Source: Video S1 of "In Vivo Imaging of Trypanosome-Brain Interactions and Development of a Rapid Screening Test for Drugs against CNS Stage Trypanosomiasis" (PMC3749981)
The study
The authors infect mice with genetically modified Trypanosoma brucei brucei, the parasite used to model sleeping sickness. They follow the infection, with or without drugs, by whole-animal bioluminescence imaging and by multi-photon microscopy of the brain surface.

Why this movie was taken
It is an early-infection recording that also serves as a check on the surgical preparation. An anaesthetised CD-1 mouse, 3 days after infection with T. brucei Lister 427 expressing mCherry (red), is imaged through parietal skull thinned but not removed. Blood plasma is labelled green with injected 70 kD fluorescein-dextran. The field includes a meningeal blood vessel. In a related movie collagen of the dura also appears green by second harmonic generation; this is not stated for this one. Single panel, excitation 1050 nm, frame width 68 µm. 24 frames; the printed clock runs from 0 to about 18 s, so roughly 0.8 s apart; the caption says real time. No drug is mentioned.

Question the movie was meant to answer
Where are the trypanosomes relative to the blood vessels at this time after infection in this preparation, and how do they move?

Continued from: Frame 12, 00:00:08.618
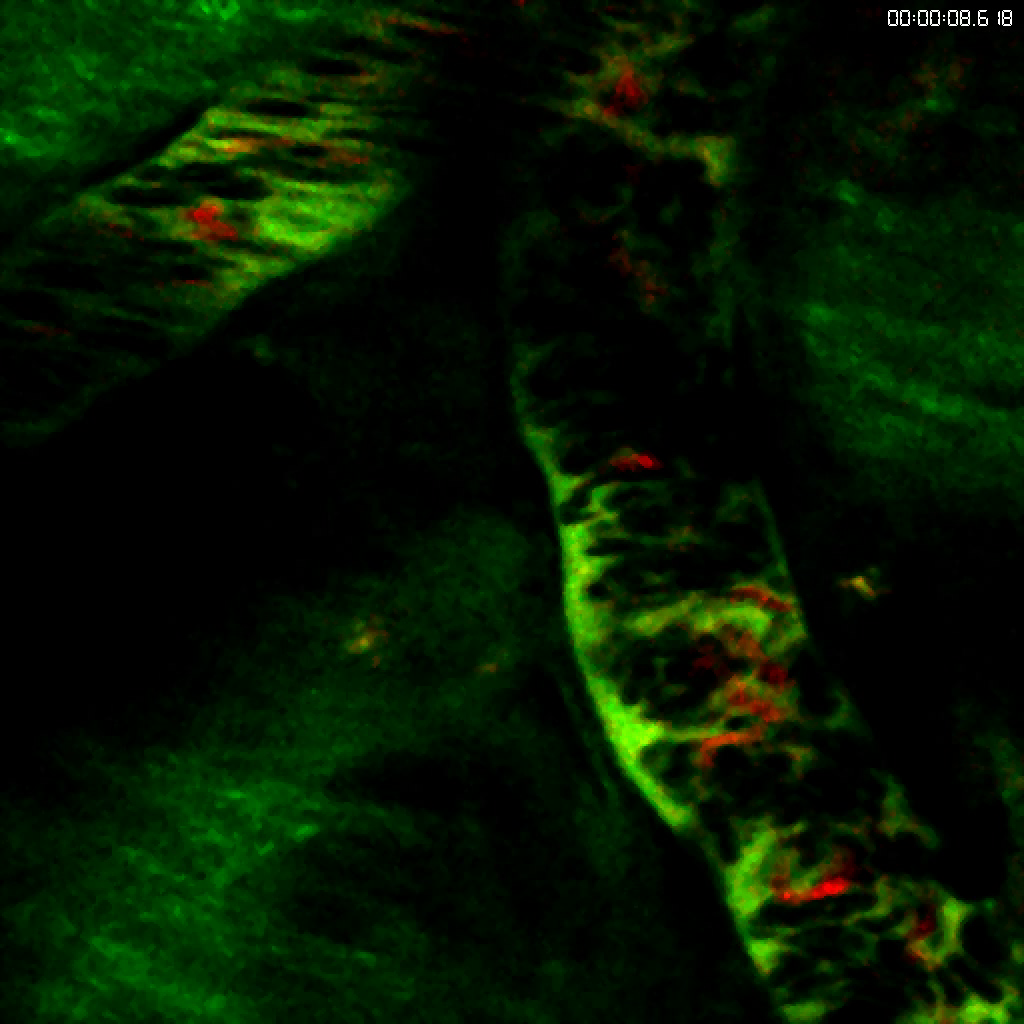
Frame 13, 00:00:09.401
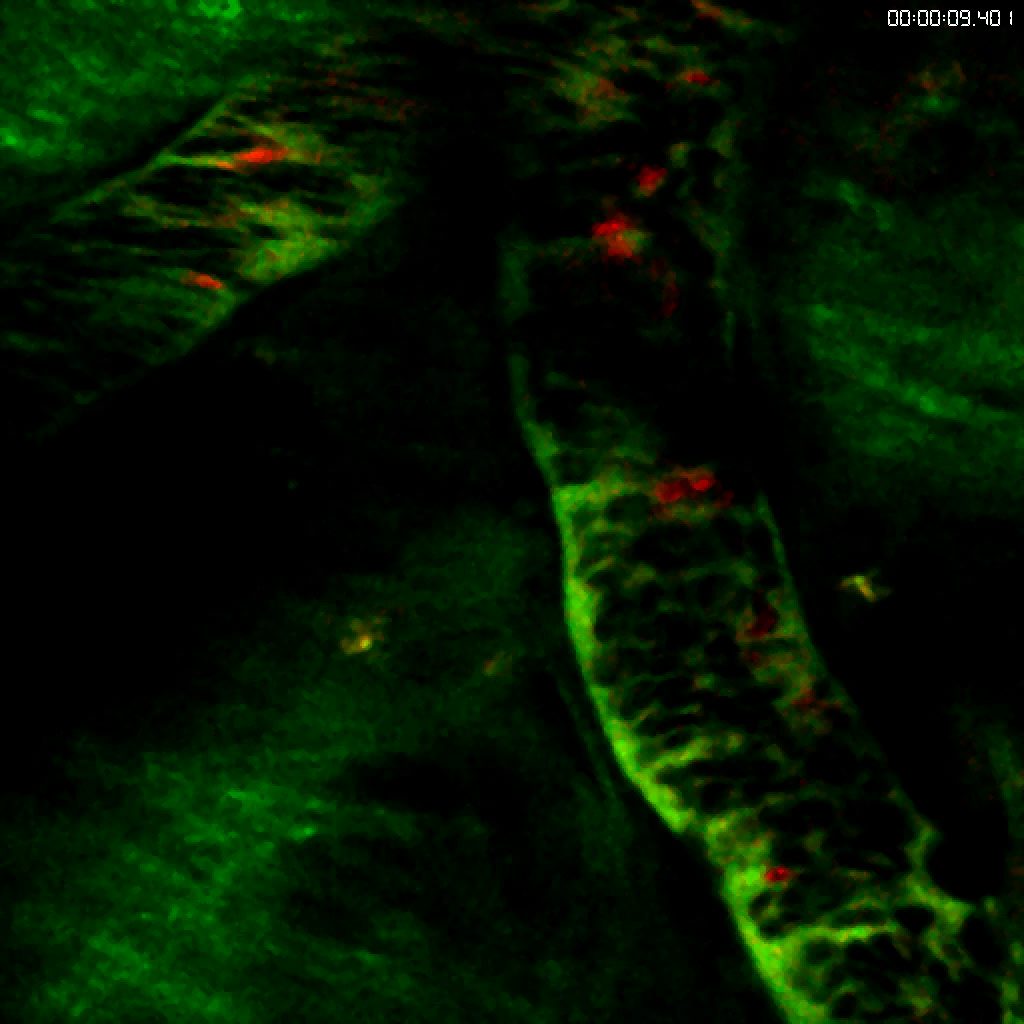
The dense part of the second trypanosome bout has moved on to the junction, and its rear is now crossing the main vessel. Blood advanced between about 25 and 30 µm, so the bodies near the junction are probably pieces of the earlier tangle about to leave, not new arrivals. A compact pair just below them fits the bright body that was at the lower end. Dim mCherry patches close to the wall opposite the plasma layer probably come from the last signals to enter. mCherry has appeared on this side in four successive frames, but carried by different parasites each time.

A compact signal, probably a parasite cut across by the optical plane, borders the plasma layer below the wall step. Red cells are again thin and stacked across the lumen, so stacking can return while parasites are present. Plasma once more fills the opposite-wall bulb, making a lasting recess that cells intermittently occupy plausible.

Two short streaks in the branch show parasites still in transit. The outside spots are unmoved and plasma remains confined.

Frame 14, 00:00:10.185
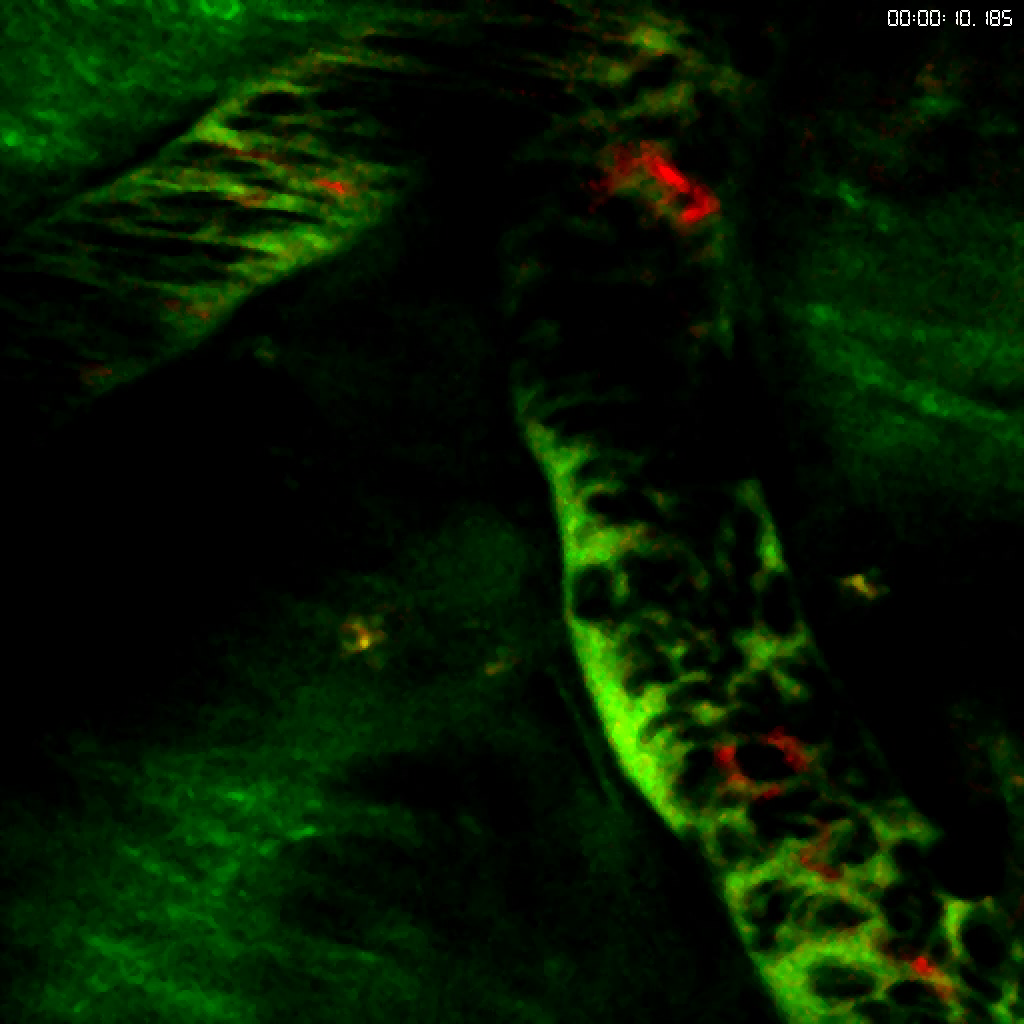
Trypanosomes keep arriving from the far end of the main vessel, and one or more now fill the plasma gap around a single red cell. mCherry forms a broken ring about 6 µm across around a dark, dye-excluding cell in the lower main vessel. One parasite, long and flexible enough to curve around a red cell, could produce this, as could two squeezed beside it. The unlabelled centre fits an extracellular parasite, and nothing here shows adhesion.

A bright body, about 9 µm of it in focus, lies near the junction. It is about 21 µm from the compact pair seen before, close to the distance the red cells moved, so it is probably that pair carried on and now better in focus. The dim patches beside the opposite wall and the compact parasite by the plasma layer have moved off too, so none was lastingly attached.

Rounder, well-separated red cells with wider plasma gaps have entered behind the stacked ones, so looser blood is probably arriving; slower flow could also reduce scan distortion. The plasma layer has broadened on the junction side of the wall step, yet a cell touches the wall further along, so the layer is not strictly cell-free. Plasma remains confined, with no convincing parasite outside.

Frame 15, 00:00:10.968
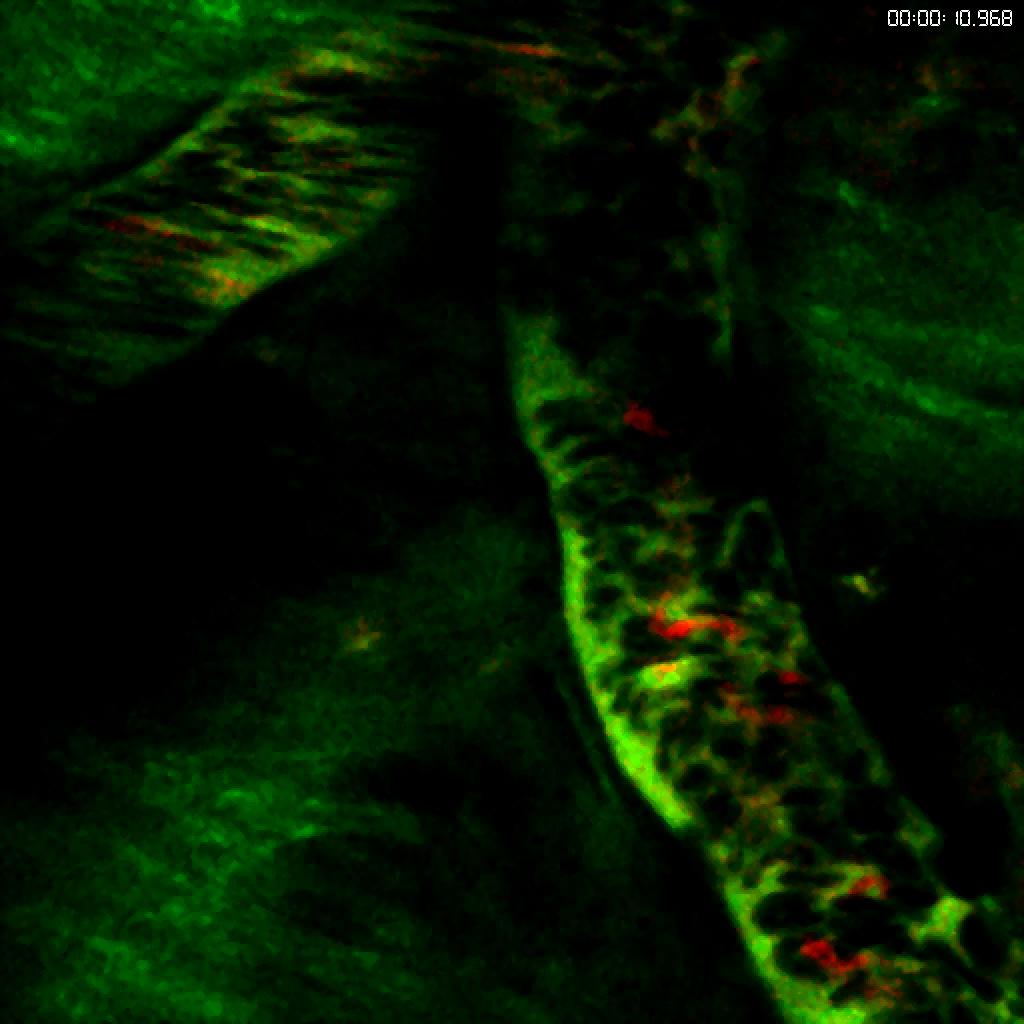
Trypanosomes continue to pass with the blood, now spread along most of the main vessel rather than gathered in one tangle. The red-cell pattern moved about 25 µm toward the junction, so the mCherry ring should now lie just below it. A single compact signal is there and may be part of the same parasite. Cells in that dim stretch are too faint to show whether it still touches its red cell. Where the ring had been, only fainter mCherry now passes. A body about 7 µm long in focus lies across the lumen higher up, with shorter pieces beside the opposite wall and new ones further down. One compact mCherry signal coincides with bright dextran, probably a parasite overlapping a plasma pocket, though a dextran-loaded blood cell is possible.

Red cells are again small and closely packed through the middle of the vessel, and the cell that touched the wall has gone, leaving the plasma layer continuous there. Plasma has also appeared along the wall below the junction, so vessel depth alone cannot explain the dimness there; cell packing contributes. No convincing parasite or new dextran appears outside.

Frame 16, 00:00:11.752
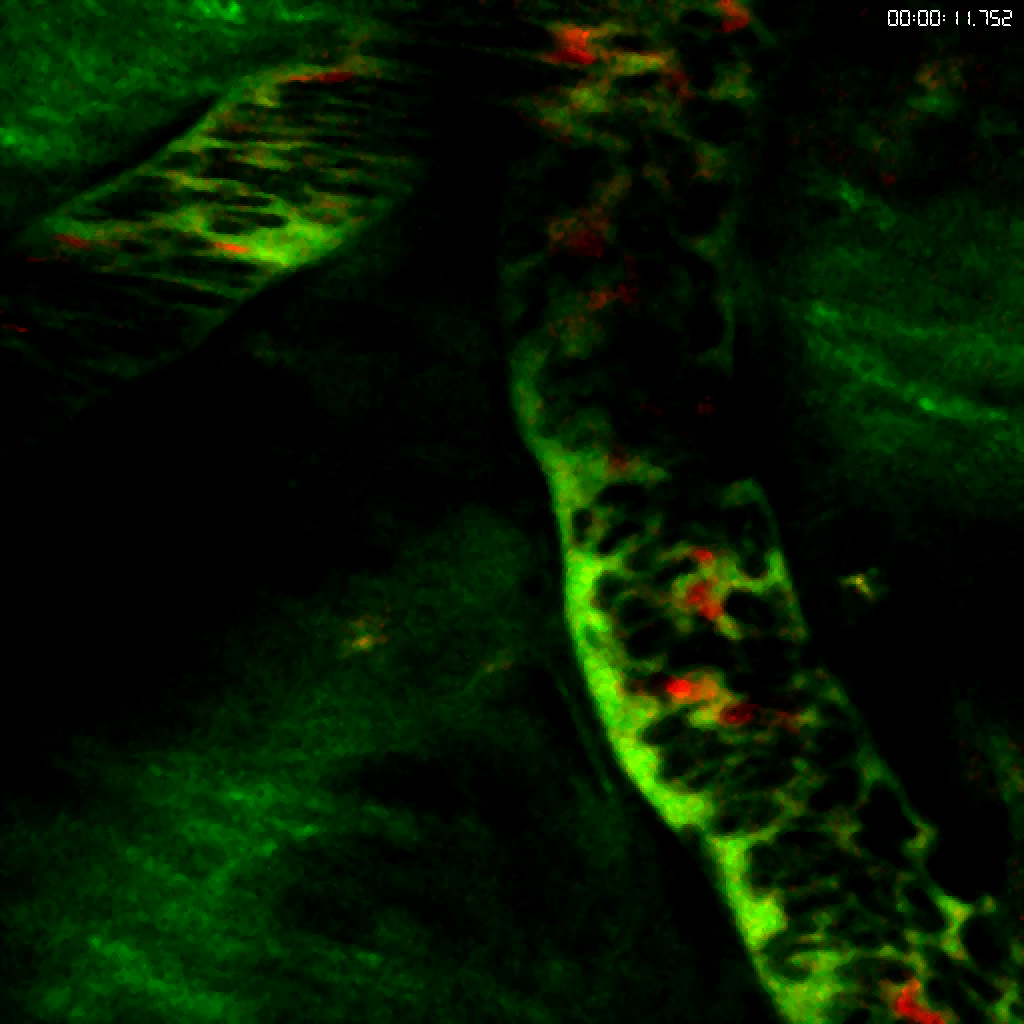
Blood is carrying the spread-out trypanosomes forward as a group that can now be recognised from one frame to the next. The two mCherry signals that had just entered at the lower end probably reappear mid-vessel as the two groups in plasma gaps, each 20 to 24 µm nearer the junction. The lower is a broken, bent signal about 9 µm long, either one parasite weaving through the optical plane or two. The parasite that lay across the lumen and the pieces beside it probably account for the dimmer signals trailing below the junction. Several bright bodies are at the junction itself, where mCherry was sparse 0.78 s earlier; these could come from the main vessel or the faster branch. Another parasite has entered at the far end.

The red cells again have larger, clearer outlines, and even the branch shows one distinct, elongated cell among its streaks, perhaps because flow briefly slowed. Plasma now almost bridges the wall step, so passing cells strongly influence that gap. Below the junction, mCherry and dextran are both mostly dim, which suggests depth or absorption contributes alongside packing. Plasma remains confined, and no convincing parasite lies outside.

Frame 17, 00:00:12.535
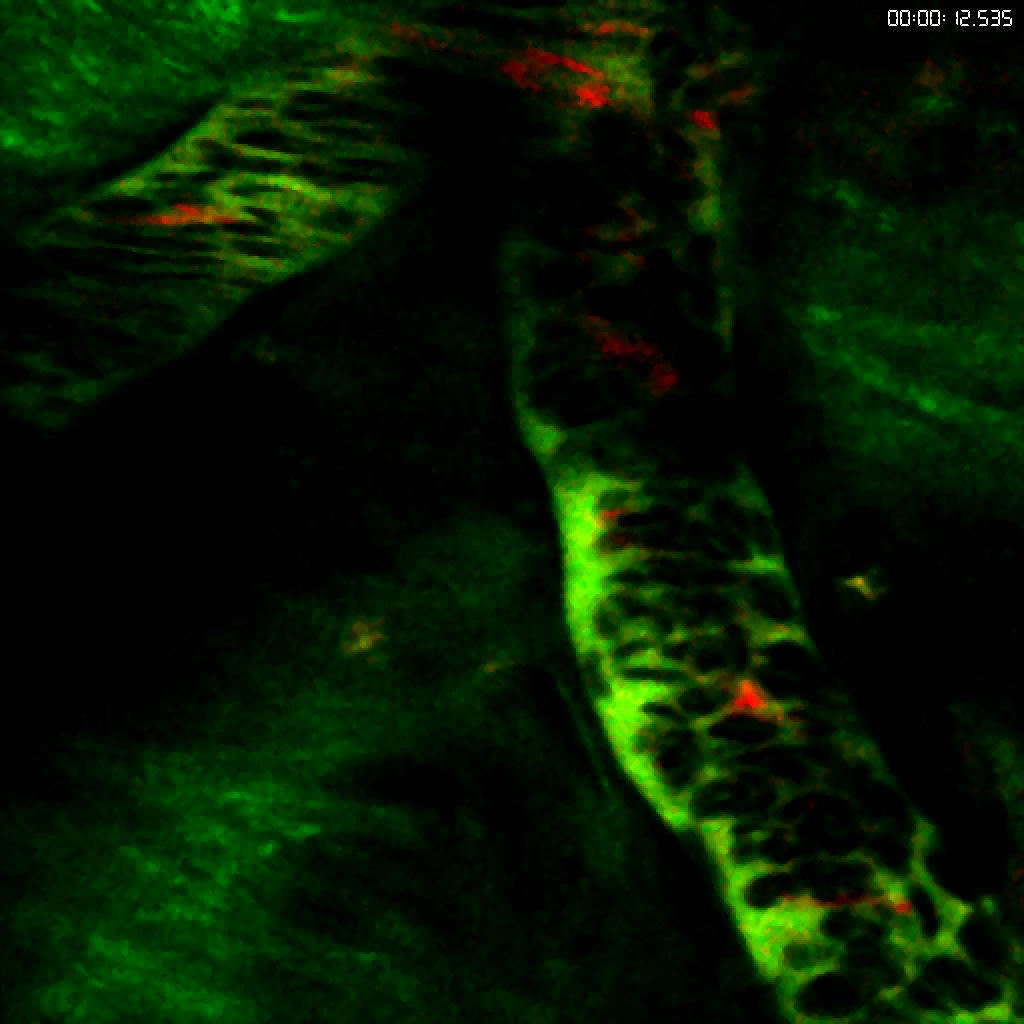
Blood is still carrying trypanosomes one after another, keeping part of their arrangement as they go. The two mCherry groups from the main vessel have probably moved about 24 µm to the stretch below the junction, where one dim body and one elongated body, about 7 µm in focus, lie in the same order. The parasite that had just entered at the far end is now mid-vessel as a compact signal wedged where several red cells meet. Behind it, a thin body about 8 µm long has entered, lying across the lumen between red-cell faces. It shows how a slender parasite can occupy a narrow plasma gap, although movement during scanning may exaggerate its straightness. A faint parasite touches the inner edge of the plasma layer.

Red cells moved by about the same distance as the parasites. They are stacked in the upper stretch but larger and rounder toward the far end, so packing varies along the vessel at one moment. The plasma layer is broad at the bend, dented by a cell just below, and parted again at the wall step. One streak marks transit in the branch. The outside spots are unmoved, with no convincing extravascular parasite or leakage.

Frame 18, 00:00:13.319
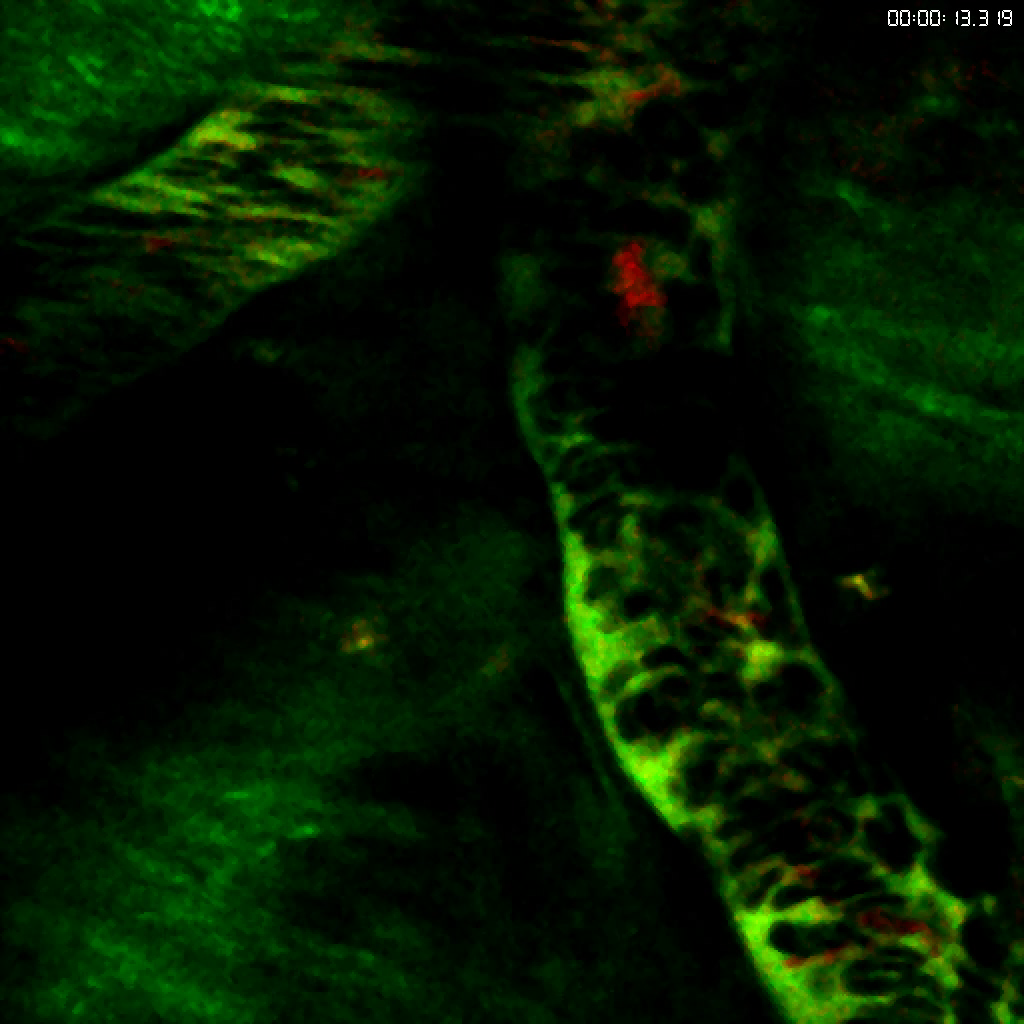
Blood has carried the densest part of this trypanosome run on to the junction, leaving mostly thin, dim pieces in the main vessel. One strong mCherry signal, about 5 µm long in focus, lies below the junction. It is probably the compact parasite that had been wedged between red cells mid-vessel, now nearly 30 µm further on. A dim, thin piece mid-vessel lies about 23 µm from where the parasite stretched across the lumen, so it may be part of the same body, mostly out of the optical plane. The short, dim pieces at the lower end have entered behind it.

The red-cell packing has travelled too. The large, rounder cells that were at the far end now form a loose upper stretch with broad plasma pockets, and stacked cells have followed into the lower vessel. Packing therefore belongs largely to the passing blood rather than to a fixed site. Cells scallop the plasma layer at the bend, and a dark cell fills the opposite-wall recess. Plasma stays confined, with no convincing parasite outside.

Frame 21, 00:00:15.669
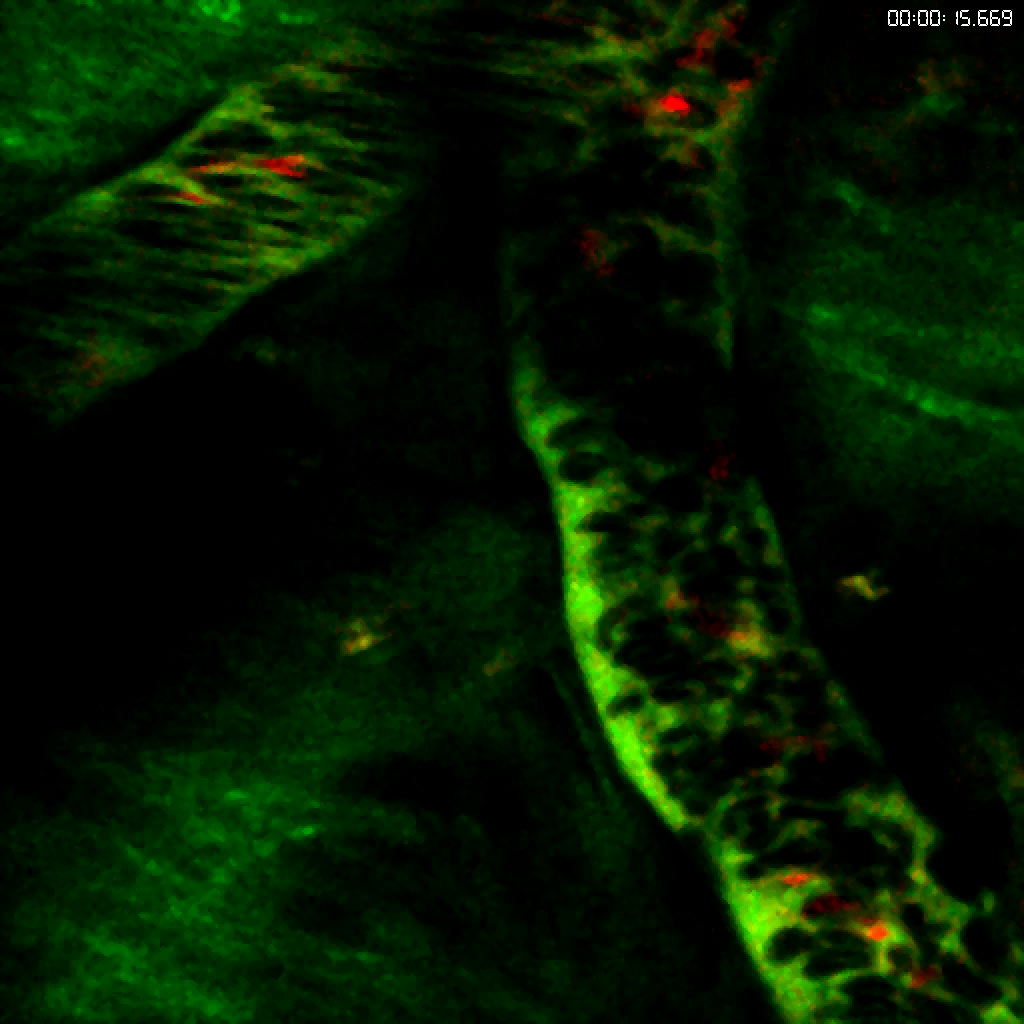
A group of trypanosomes has crossed the main vessel toward the junction and another has entered behind it. The first group appeared in the lower main vessel at 14.10 s. By 14.89 s two bright bodies, one with the same trailing limb as before, lay 20 to 26 µm further on, one beside the plasma layer, while the lower stretch was nearly clear. By 15.67 s bright signals at the junction and dim ones below it lie where the group should have arrived, though the branch may also have supplied some. Red cells advanced by similar distances, so flow carried parasites and cells together.

Behind them, a broken chain of mCherry now spans about 11 µm among red cells at the lower end. One parasite weaving through the optical plane or several could form it. Streaks in the branch show parasites in both vessels.

The plasma layer is again nearly continuous to the wall step, scalloped by small red cells. The outside spots have not moved, and there is no convincing extravascular parasite or new leakage.

